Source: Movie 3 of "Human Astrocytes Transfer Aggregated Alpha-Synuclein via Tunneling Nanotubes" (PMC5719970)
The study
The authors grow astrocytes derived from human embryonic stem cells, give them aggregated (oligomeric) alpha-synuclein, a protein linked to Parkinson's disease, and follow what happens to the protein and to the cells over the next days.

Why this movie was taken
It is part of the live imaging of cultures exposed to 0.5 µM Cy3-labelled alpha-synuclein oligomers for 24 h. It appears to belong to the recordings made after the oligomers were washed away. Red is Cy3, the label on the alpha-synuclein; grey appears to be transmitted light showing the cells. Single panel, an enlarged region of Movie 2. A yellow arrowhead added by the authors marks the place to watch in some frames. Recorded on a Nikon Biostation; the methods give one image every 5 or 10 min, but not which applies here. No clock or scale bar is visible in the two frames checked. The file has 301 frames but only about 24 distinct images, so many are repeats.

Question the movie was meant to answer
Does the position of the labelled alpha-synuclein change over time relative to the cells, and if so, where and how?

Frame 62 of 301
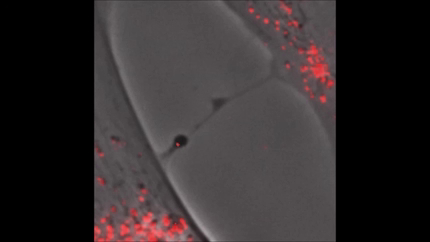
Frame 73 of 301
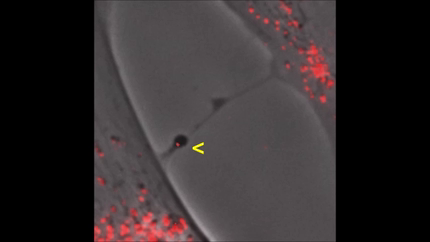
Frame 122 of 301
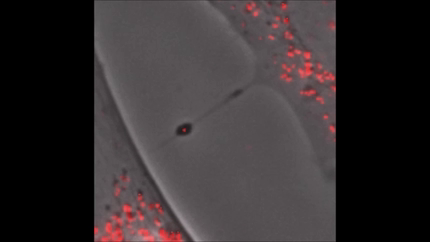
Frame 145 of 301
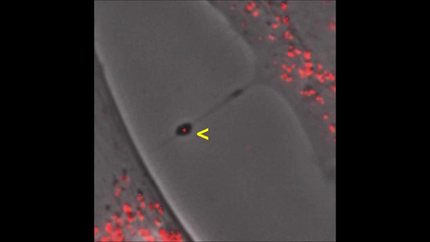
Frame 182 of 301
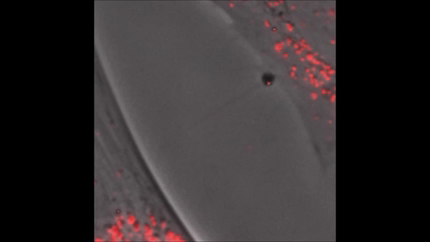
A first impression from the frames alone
Receiving astrocyte may be retrieving a piece of its neighbour, rather than the donor sending it. The frames show asymmetry that favours the receiver. Its cone of cytoplasm is broad at frames 62 and 122, the donor-side stalk and cone dwindle between those images, and the receiver's cone flattens as the bulge arrives. The bulge moves about 5 µm in the first interval and about 16 µm in the second, after the donor attachment has become hard to see. Inference: a receiver-built process may have gripped the donor edge, pulled off a label-bearing piece and been reeled in, closer to trogocytosis or phagocytic retrieval than to vesicle trafficking along an open nanotube. Against this, the margin retreats only about 2 µm and a straight thread persists behind the bulge, so sliding along a tether also fits. The intervals between the displayed images are unknown, so the larger second step is not proof of acceleration.

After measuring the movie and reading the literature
Who moves the bead between two astrocytes?
In one event, a labelled bead crosses a thin bridge from one astrocyte to another in about 20 minutes, but its uneven shape and motion do not show whether the receiving cell pulls it, the sending cell pushes it, or it slides along by itself.

What cannot be decided comes first. Showing that the receiver pulls needs the membranes of the two cells in different colours, a force test and images every few seconds. None exists here. This is one event in five pictures, which Fig 4B places 10 min apart.

Two astrocytes face each other across about 23 µm. Between two pictures a thread spans the gap, carrying a dark swelling with one Cy3 spot and an unlabelled swelling ahead of it. The labelled swelling reaches the upper cell and is no longer outside it in the last picture.

After correcting a 16 px jump in the authors' crop, the swelling moves about 4 µm and then 17 µm. As the intervals are equal, its mean speed rises about fourfold. The donor stalk thins sharply between the two pictures and the receiver's tent-like tip later flattens. So the first reader's shapes are there.

They do not identify the puller. A tent-shaped margin suggests tension, which both ends of a thread share (inference). Against simple reeling, a faint thread trails the swelling after arrival, and the two swellings move 24 and 35 px, so they are not fixed marks on a rigid rope. Both points are weak. The trailing thread cannot be detected at one stretch nearer the donor in either late picture and is not resolved at the donor margin. A stretching rope would also change the spacing. A pulled swelling could draw a tether behind it. The faster second step after the stalk thins fits reeling or elastic recoil at least as well as sliding. The swelling also shrinks, and its red signal is lower on arrival, which I cannot explain.

A faint line at another angle was present before the bridge. It is lost before the receiver and is weak next to the donor, so it neither shows who built the bridge nor contradicts the paper's formation time of under 10 min.

In the passages read, the paper reports the transfer and credits the stressed donor with sending out nanotubes, without discussing receiver pulling. Swellings that travel along membrane nanotubes and fuse at the end are known. Microglia passing on alpha-synuclein act from the donor side.

In Movie 1, in the one transfer examined closely, the neighbour's ruffling edge seems to advance to cargo beside a retracting cell, enclose it and carry it inward. This is by eye, without membrane labels, and is not reeling along a bridge.

I judge passage along a thread with the driver unknown most likely (about 55%), and receiver reeling possible but untested.

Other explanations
1. Receiver reels in a donor piece (first reader), about 20-25%. For: direction, faster after the stalk thins, tip flattens. Against, weakly: partial trailing thread; changed spacing; margin retreats about 2 µm while the bulge moves 17 µm, so reeling would have to happen inside the cell. Untested: whose membrane, any pulling force.
2. Elastic or tension-driven flow once the donor neck thins, about 15%. For: both swellings go the same way, faster later. Against: nothing measured excludes it; no tension measured.
3. Drifting strand or debris that attached, about 5%. For: appears whole between two pictures. Against: receiver margin is deformed at the attachment and the bulge disappears at the receiver by E.
4. Artefact. The crop jump changes the apparent first step (14 px raw, 24 px corrected) and adds false margin motion; it does not create the transfer.

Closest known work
Nearest opened for form: PMC6627088 (passages), 'gondola' swellings that travel along membrane nanotubes and fuse at the end; no alpha-synuclein, no pulling receiver. Nearest opened for cargo: PMC8527836 (passages), microglia extend alpha-synuclein-bearing processes, deliver and retract; the donor is the active cell. PMC5719970 (opened): same event, read as donor-sent TNT. PMC13237313 (passages): TNTs form by protrusion or by cells parting; how directionality is imposed is unknown.
Abstract only: PMC6334941 (bodies moving in tethers), PMC5485076 (nanotubes carry membrane from dying to viable cells), PMC7956485 (trogocytosis in non-immune cells), PMC10195781 (TNTs between neuronal and microglial cells).
Left as new: only the question, in 1 event, of whether a receiving astrocyte helps to draw in the swelling. It was not found in 9 searches of open titles and abstracts, and is not shown here.

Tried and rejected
Checking the faint threads in Movie 2 (A 0.12, null maximum 0.09; E 0.07, null maximum 0.12): A marginal, E not detected; same raw pictures, so not independent, and nulls for B-D were spoiled by bulge, margins or arrow. Template registration of Movie 3 on Movie 2 failed for B-D. Tracing the bulge to one donor body failed. Automatic receiver-edge positions near the thread were unstable. D's line is absent in A (-0.15) and B (-0.53) but present in C (2.39), D and E, so the thread's line is not constant through the event.

